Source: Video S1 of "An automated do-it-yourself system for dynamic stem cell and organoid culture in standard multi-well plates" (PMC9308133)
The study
The authors build a low-cost platform that combines ordinary multi-well plates with microfluidic control, so that medium is exchanged automatically on a microscope stage. They test it on mouse embryonic stem cells and on 3D gastruloids.

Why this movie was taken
It is an example from the timed medium-switch experiments. Mouse embryonic stem cells carrying Rex1-GFP (a reporter of the naive pluripotent state) were seeded in medium with activin A and bFGF, which induces epiblast-like cells (EpiLCs). After 5 h they were put on the platform in 2i/LIF medium, which promotes naive pluripotency; full medium exchanges were programmed every 2 h. The movie is a single panel of transmitted-light (brightfield, "DIA") images in grey; GFP is not shown. One image per hour, 42-h acquisition, 42 frames. Contrast was adjusted for display. Scale bar 100 µm. No clock is printed.

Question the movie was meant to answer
How do the number, shape and arrangement of the cells in this field behave over time in 2i/LIF on the automated platform, after a short EpiLC stimulation?

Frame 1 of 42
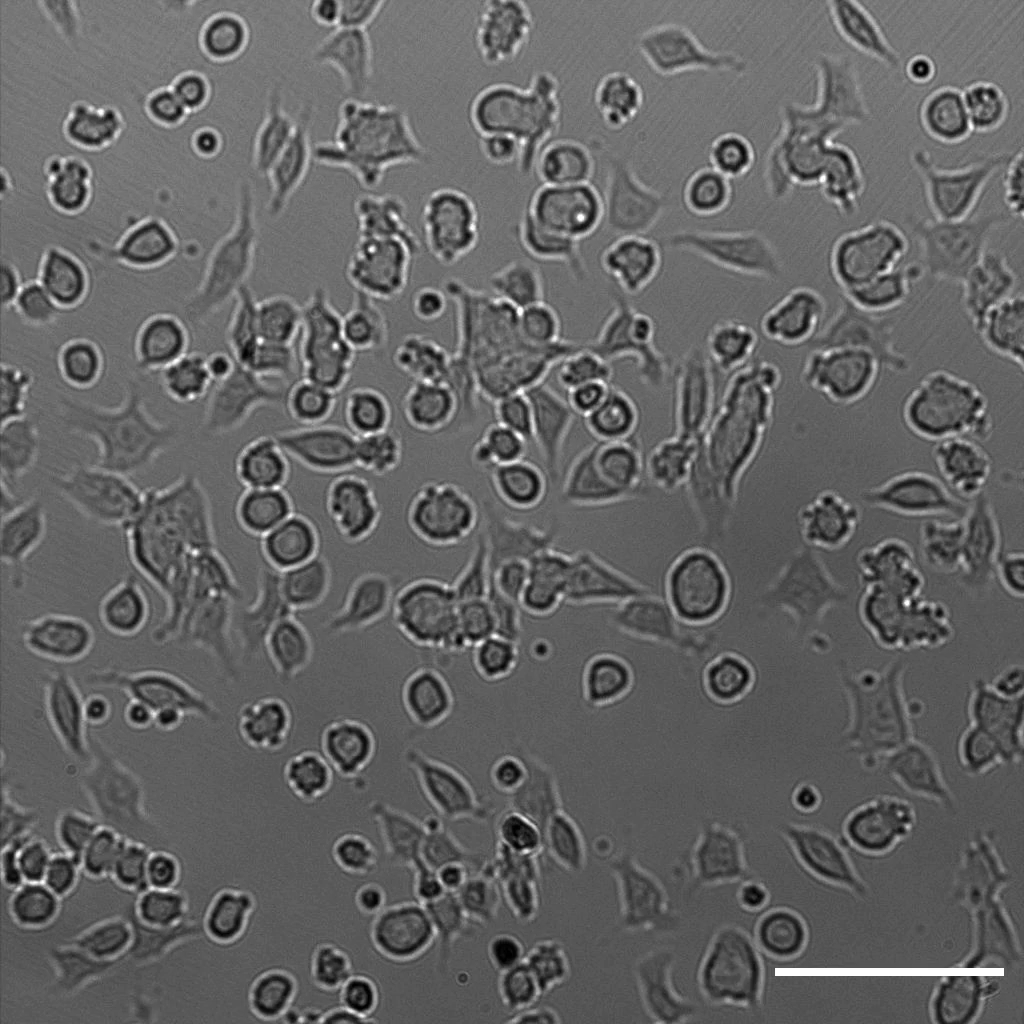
These mouse embryonic stem cells have only recently attached and are still mostly scattered as single cells, pairs and small clusters, at an early stage of spreading. Their state depends on the signals in the medium: activin A and bFGF, acting through SMAD2/3 and FGF-ERK, push naive cells toward a formative, epiblast-like state. 2i normally opposes this by inhibiting MEK and GSK3, which limits ERK-driven differentiation and relieves TCF3 repression of naive genes, while LIF supports self-renewal through STAT3. The experiment asks what the cells do when a 5 h priming pulse is replaced by 2i/LIF refreshed every 2 h. The pulse is probably too short to commit them: in other work, cells kept out of 2i for 16 h still formed colonies in 2i/LIF at full efficiency (PMC5399622).

Adhesion is uneven. Some cells are round with bright, refractile rims, so still tall and weakly spread; others have flattened into thin polygons or stretched into spindles, gripping the substrate through tapered protrusions. Many rounded cells carry knobbly surface blebs, where membrane bulges from the actin cortex. This could reflect recent dissociation and incomplete attachment, stress or early apoptosis, but also the priming itself, because ES cells leaving the naive state bleb intensely before they spread (PMC7875115); one frame cannot separate these. The small, dark, round bodies are probably dead cells or fragments. No compact, dome-shaped naive colonies have formed yet, and without GFP, morphology alone cannot reveal Rex1 status.

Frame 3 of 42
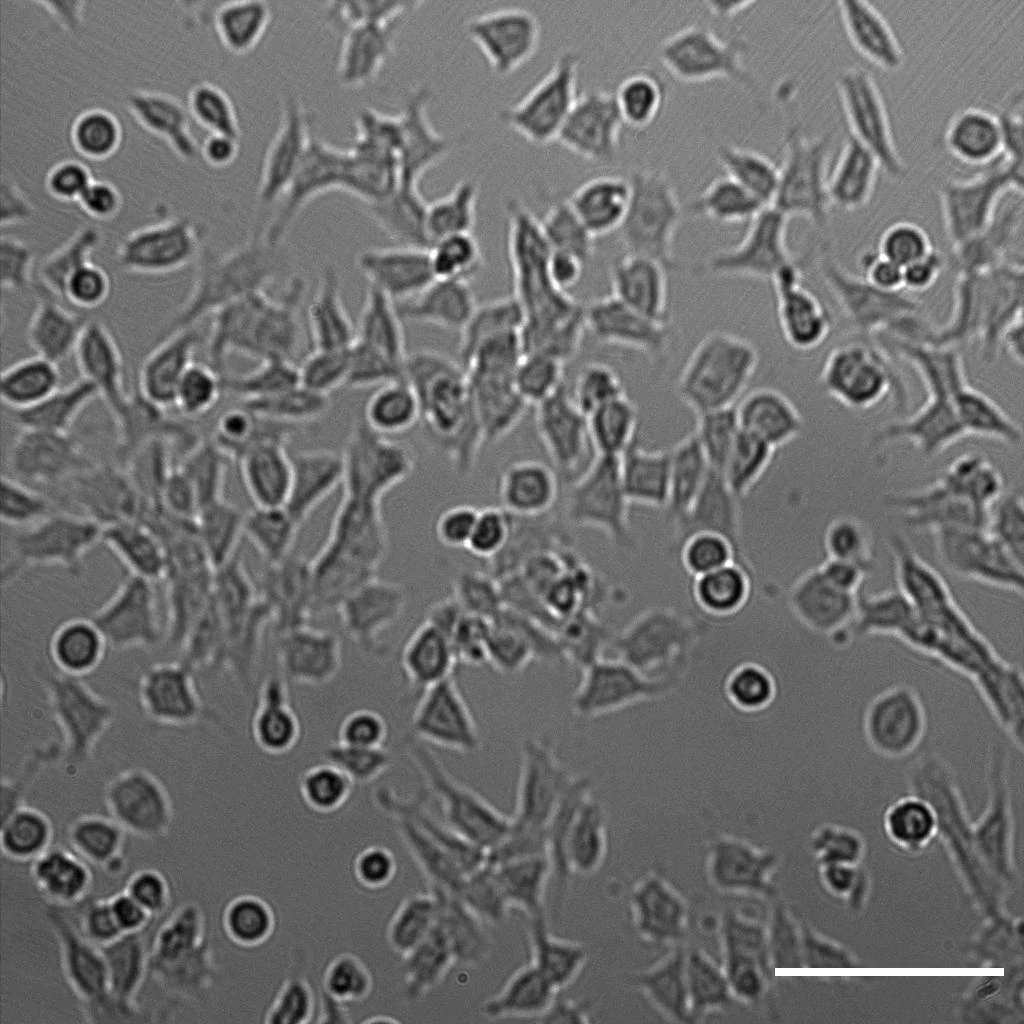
Over these two hours the cells complete much of their attachment, spreading onto the substrate and joining their neighbours. Most of the blebbing is already gone after the first hour, when roughly a tenth of the field passes from bare to covered, and smooth, thin polygons or spindles now dominate. At the population level the blebbing was therefore largely reversible, which weakens the apoptosis explanation. Two explanations remain: recovery from dissociation or handling, or a normal step in losing naive shape, since in other work ES cells leaving naive pluripotency bleb, lower their membrane tension and then spread (PMC7875115).

Scattered cells now form chains and loose sheets, where E-cadherin probably stabilises contacts. The sheets remain flat rather than domed: 2i/LIF has not visibly compacted them, and spreading may reflect attachment or residual priming as much as cell identity.

Some cells are probably dividing. One large oval cell rounds up, then gives way to two touching round cells, consistent with mitosis, although hourly images do not show the split itself. A few dark or knobbly cells persist and may be dying.

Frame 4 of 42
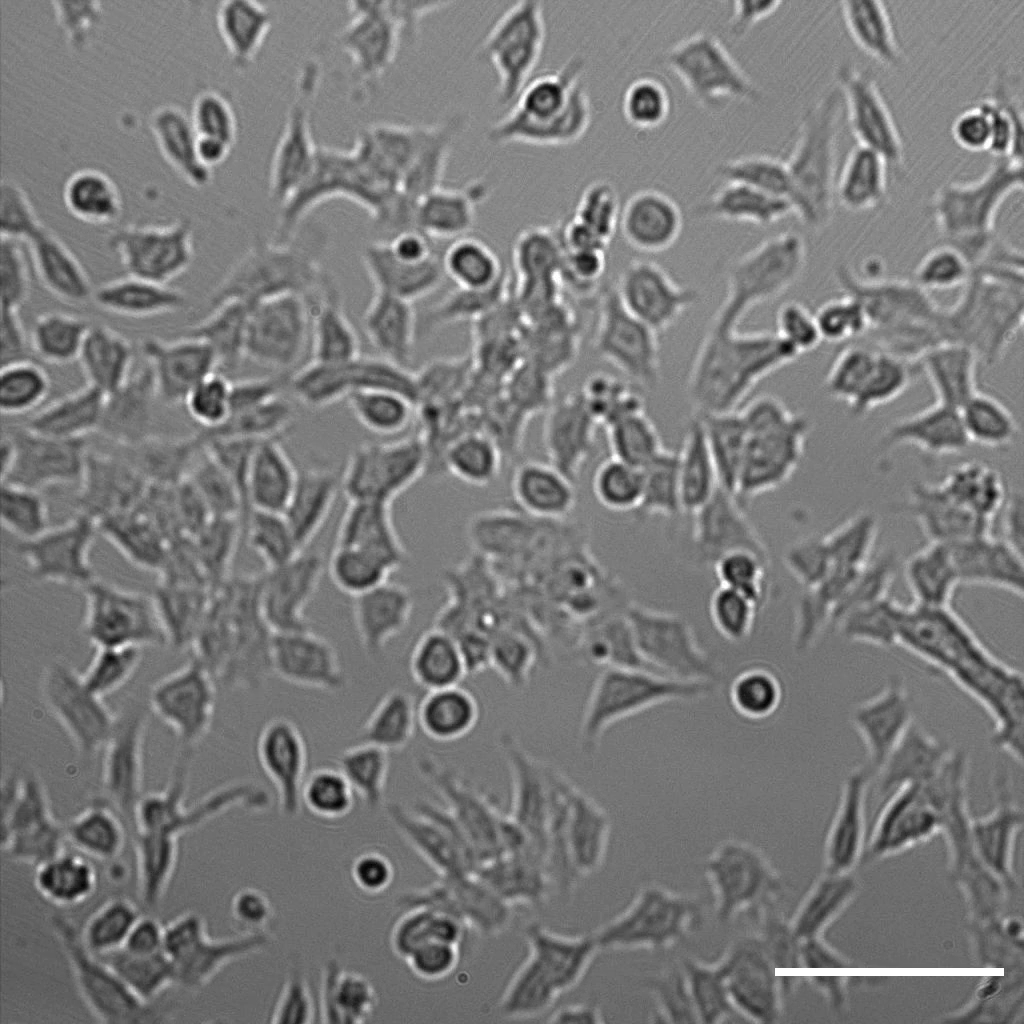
The cells are now highly motile and keep rearranging their contacts, so the sheets remain fluid. Within one hour the chain of elongated cells in the centre gathers into a denser patch whose cell borders are hard to trace, probably through E-cadherin contacts and actomyosin pulling neighbours together. Just below it, a knobbly cluster flattens into a thin, continuous sheet. Cohesion is growing, but this is still not a domed naive colony.

Rounding goes both ways. Several round cells and pairs have spread or moved out of place, while a flat, pale cell near the central patch is replaced by a smooth, round one, consistent with mitotic entry, though one hour cannot exclude simple detachment.

A minority appears to be dying: a knobbly cell beside the central patch gives way to a cluster of small, dark spheres, as expected of apoptotic fragmentation. So blebbing was reversible in most cells but probably not in all.

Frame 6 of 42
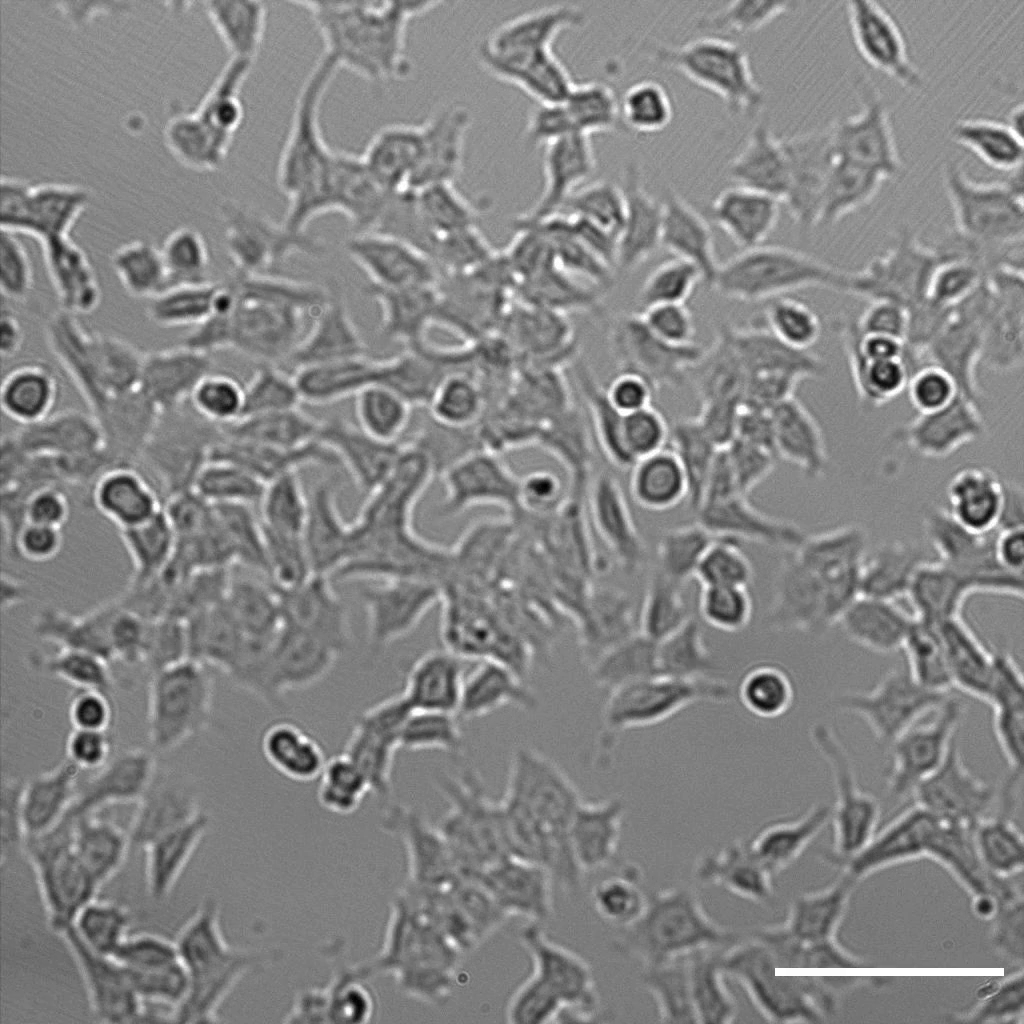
The cells are knitting the separate patches into one branching, fluid network. The dense central patch and the thin sheet below it were apart; within an hour elongated cells reached across the gap, and now they form a continuous layer around rounded openings. The smooth, concave edges of these openings suggest actomyosin tension along the margins, with cadherin junctions probably linking neighbours. Cohesion is growing sideways, still without doming.

Division may contribute, because round, refractile pairs now sit at several places in the network, but no single case is secure. In the gap at lower left, a lone teardrop-shaped cell pulls in its tail, puts out a knob and becomes a smooth peanut shape; its waist is shallow and no daughters separate, so this could be early cytokinesis or only a change of shape in a weakly attached cell. Near the lower sheet, a knobbly round pair gives way to flattened cells, consistent with respreading.

Loss continues too. In the central opening, a large round cell is replaced by a small, dark body: either it shrank and died, or debris settled after it left. An isolated, refractile cell below the sheet stays round throughout, too long for ordinary mitosis, so it is probably arrested or poorly attached, though death cannot be excluded.

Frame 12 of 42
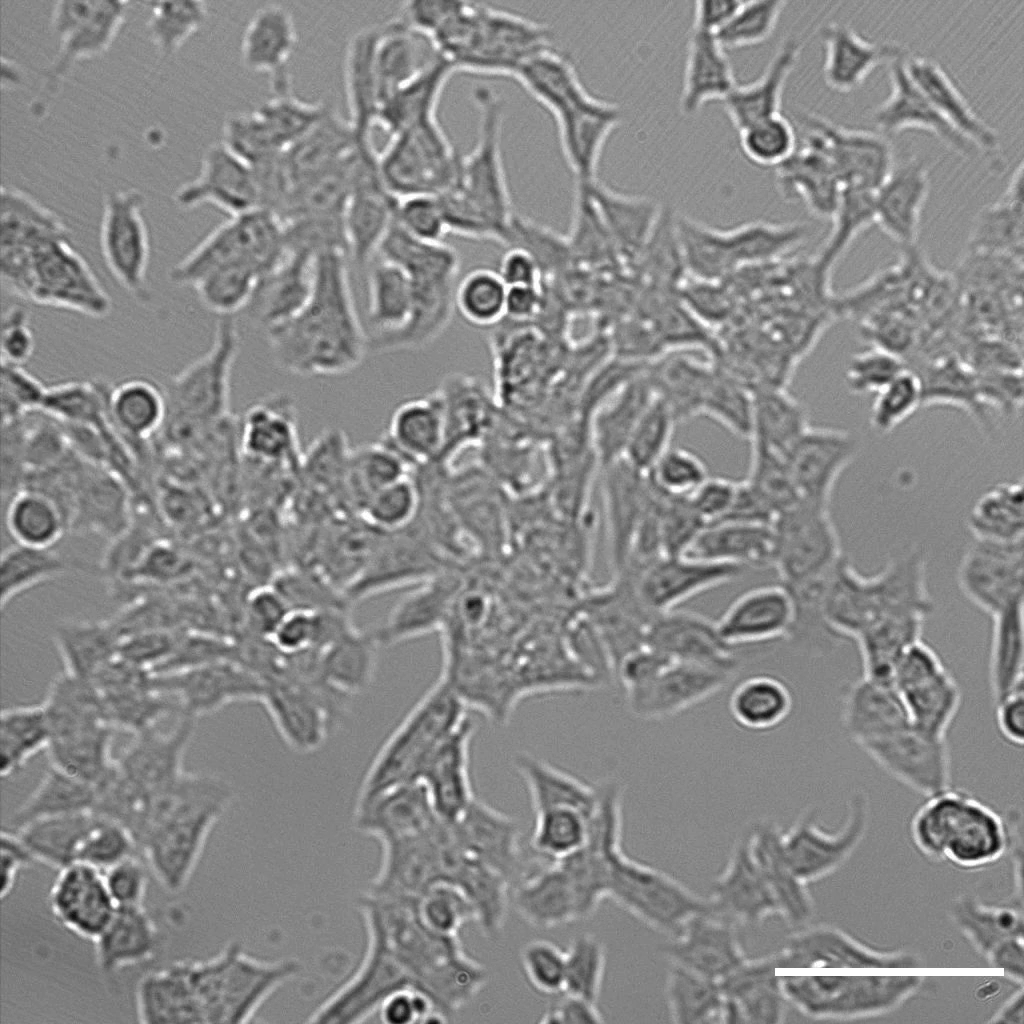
The cells are pulling the fine network into fewer, broader sheets without gaining much ground: about 30% of the field stays bare throughout. Contraction now tears tissue as well as joining it. Many small openings in the central layer close or narrow to slits, leaving a granular sheet with few traceable borders. Above its left side, however, a multicellular bridge thins to a taut strand, then gives way between frames 10 and 11; the edges draw back and a wide gap opens. Actomyosin tension outcompeting adhesion probably explains this. A large round cell lies beside the bridge just before it breaks, so loss of grip during rounding may also contribute.

Division is better supported: at the upper tip of the lower sheet, a round cell at frame 9 is a refractile pair an hour later, then flattens as two neighbours, as expected of mitosis. The peanut-shaped cell in the lower-left gap, by contrast, becomes a single round body by frame 8 and is gone from that spot at frame 9, so it shows no completed division.

Near the lower left and lower right, compact, bright-rimmed clumps stand above the flat cells. They could be early 2i/LIF-driven compaction or clustered rounded, dying cells; persistence and growth would favour colonies.

The isolated round cell is not inert: it is two-lobed for about three hours, then single again, perhaps failed cytokinesis or two cells overlapping.

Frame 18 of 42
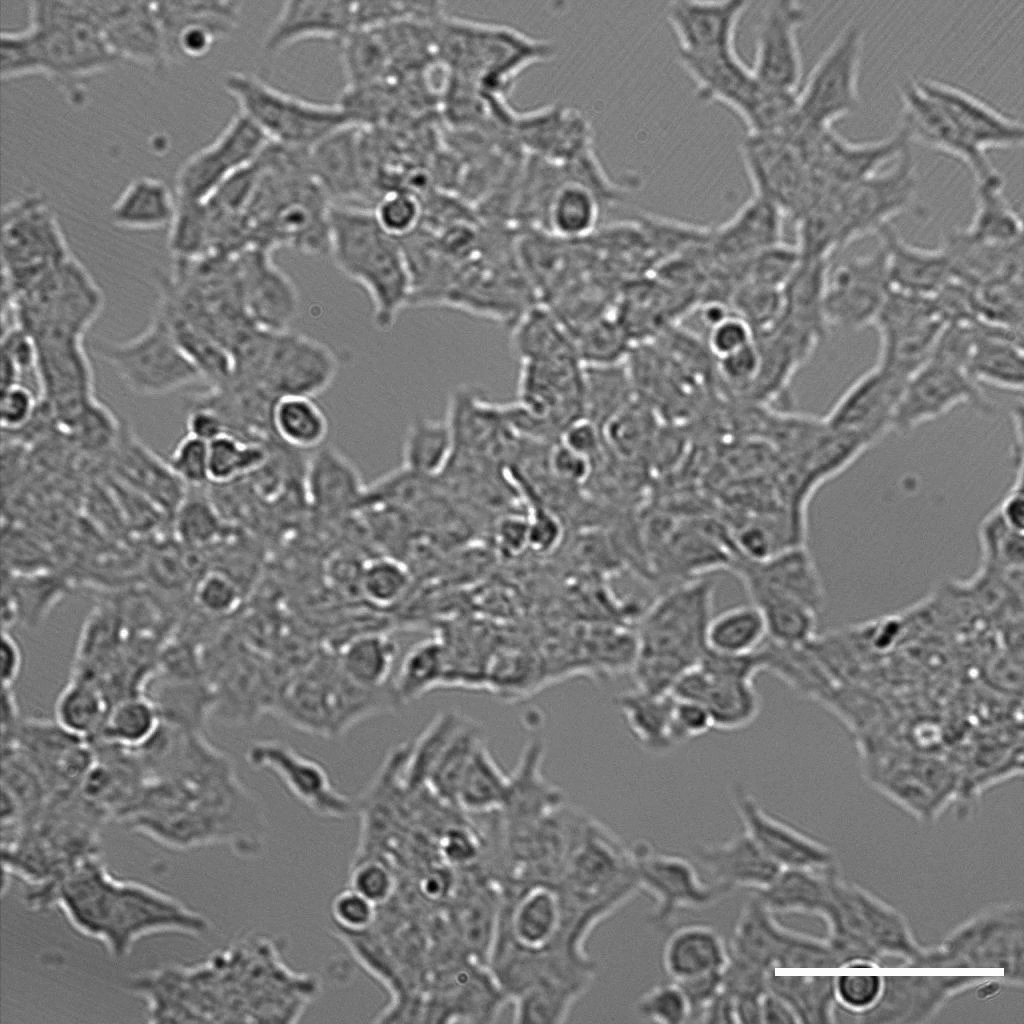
The cells are holding together as broad, flat sheets, and bare ground falls from about 30% to 25% of the field, still without naive-style doming. The two raised clumps do not become colonies. The lower-right one spreads into a granular sheet within about two hours. The lower-left one lasts longer: it stays compact, with round cells appearing beside it, until frame 17, and is replaced by flat, spindle-shaped cells at frame 18. That is too long for ordinary mitotic rounding, so it may have been a brief local compaction or a group of poorly attached cells.

Tension keeps remodelling the sheets. The thin arch at the top loses its hold on the central layer between frames 13 and 14 and shortens, and by frame 15 one of its cells has rounded up at the end. The bridge joining the lower sheet to the central one breaks between frames 15 and 16, leaving bare ground between them; a round cell on one new edge and a round pair on the other suggest that rounding for division loosened the link. In other cells, mitotic entry dismantles focal adhesions (PMC9106588). The left-centre gap stays open throughout, its edge concave between pointed anchor sites.

Refractile round pairs appear and vanish within an hour at many sites, as expected of frequent division. A small dark pair in the central sheet persists, then dwindles to one body, more like apoptotic remains. The isolated round cell elongates and apparently merges with flattening neighbours, so it was probably alive.

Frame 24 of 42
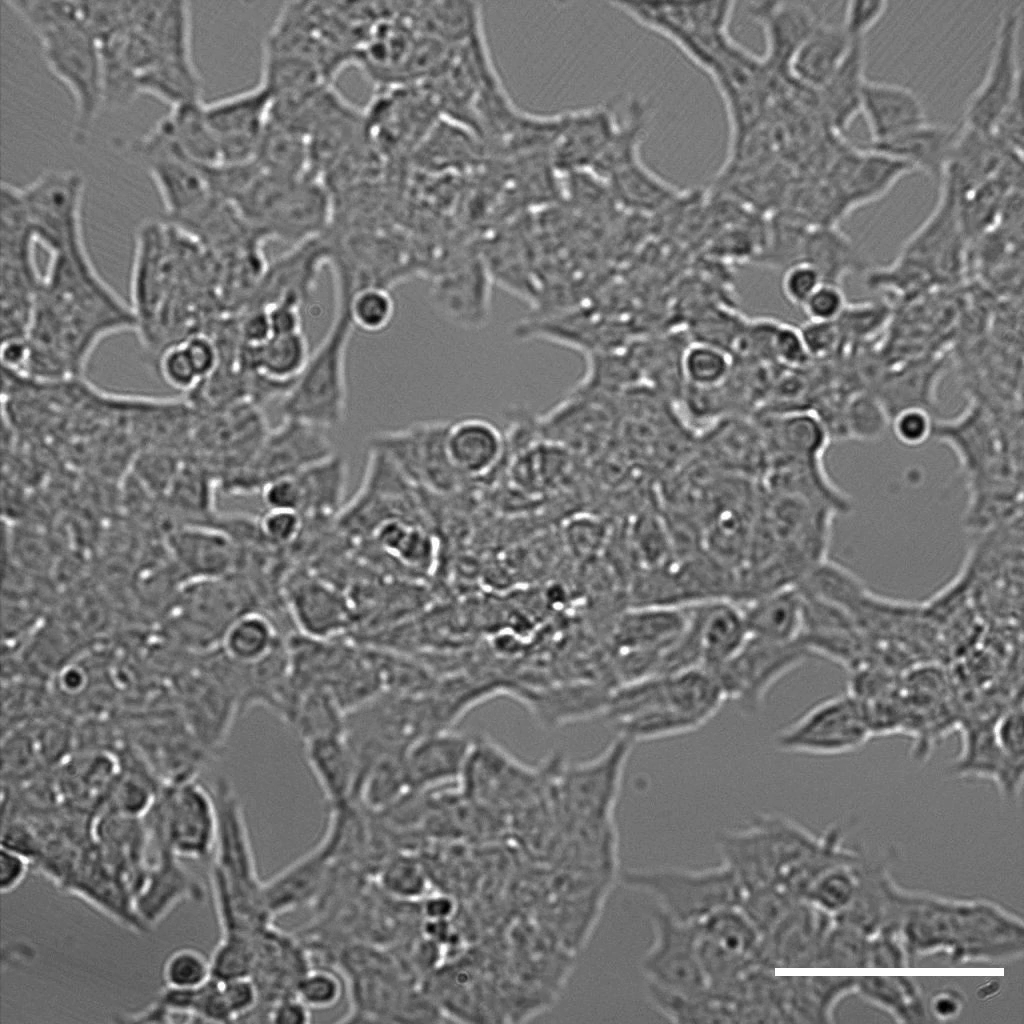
The cells are filling the field mainly by division and lateral spreading, and separate sheets now fuse while remaining flat; bare ground falls from about 25% to 18%. The lower sheet, isolated six hours ago, has joined the central and left sheets, enclosing a rounded opening. The right-hand gap loses nearly half its area.

The left-centre gap is reshaped rather than closed, its area hardly changing. Round, refractile cells clutter its right side at frames 19 and 20; an hour later the gap has lengthened there by almost 20 µm to a point, and by frame 23 that end is a smooth, taut arc. Rounded cells letting go and tension pulling the margin straight probably act together. Meanwhile its lower edge advances and elongated cells span its left side, so supply and crawling push the other way.

Division gets its clearest evidence here: beside this gap a large round cell shows paired bands across it at frame 23, suggestive of anaphase, and is no longer round an hour later. At the upper edge, a cell rounds on a trailing tail, then gives way to two bodies, but a small round one lingers, perhaps failing to respread. Dark fragments within the central sheet suggest some continuing death. 2i/LIF-driven doming remains absent.

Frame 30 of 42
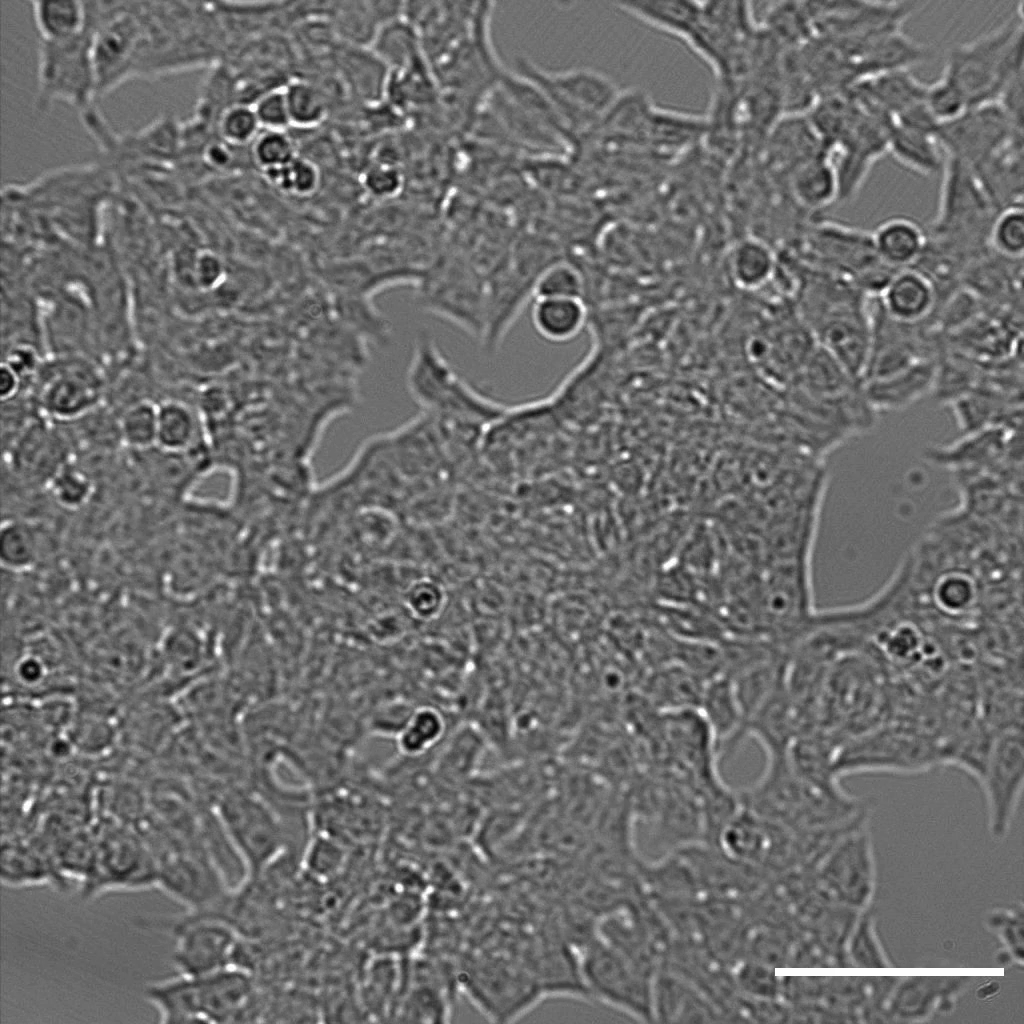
The cells are approaching confluence, and division and sheet fusion now make the layer more crowded but still flat; bare ground halves, from about 18% to 9%. The lower-right island joins the lower sheet in the first half of this interval, and the openings trapped between them shrink to a small round hole and a closing crescent. The opening enclosed earlier at lower left shrinks to a small oval remnant with a slit beside it. These small gaps probably seal by crawling, crowding and contraction of the margin, which cannot be separated here.

The left-centre gap loses about half its area, unevenly: pointed protrusions reach in from its upper edge, then a cell from the lower edge extends between them, almost splitting it. The right-hand gap hardly changes in area and keeps a straight, taut margin, so crowding has not yet overcome tension there.

Division continues. In the opening above the lower sheet, a round cell at frame 27 carries a single bar across its middle, as a metaphase plate would look, and is two-lobed an hour later. A large mottled cell left of the central gap, round for two hours, gives way to a nearby pair, probably also by mitosis. A cell on that gap's rim stays round, becomes knobbly and has small fragments beside it by frame 27, suggesting apoptosis, although a smooth round pair at the same place afterwards leaves a delayed division possible. Growth outpaces loss, without 2i/LIF-like doming.

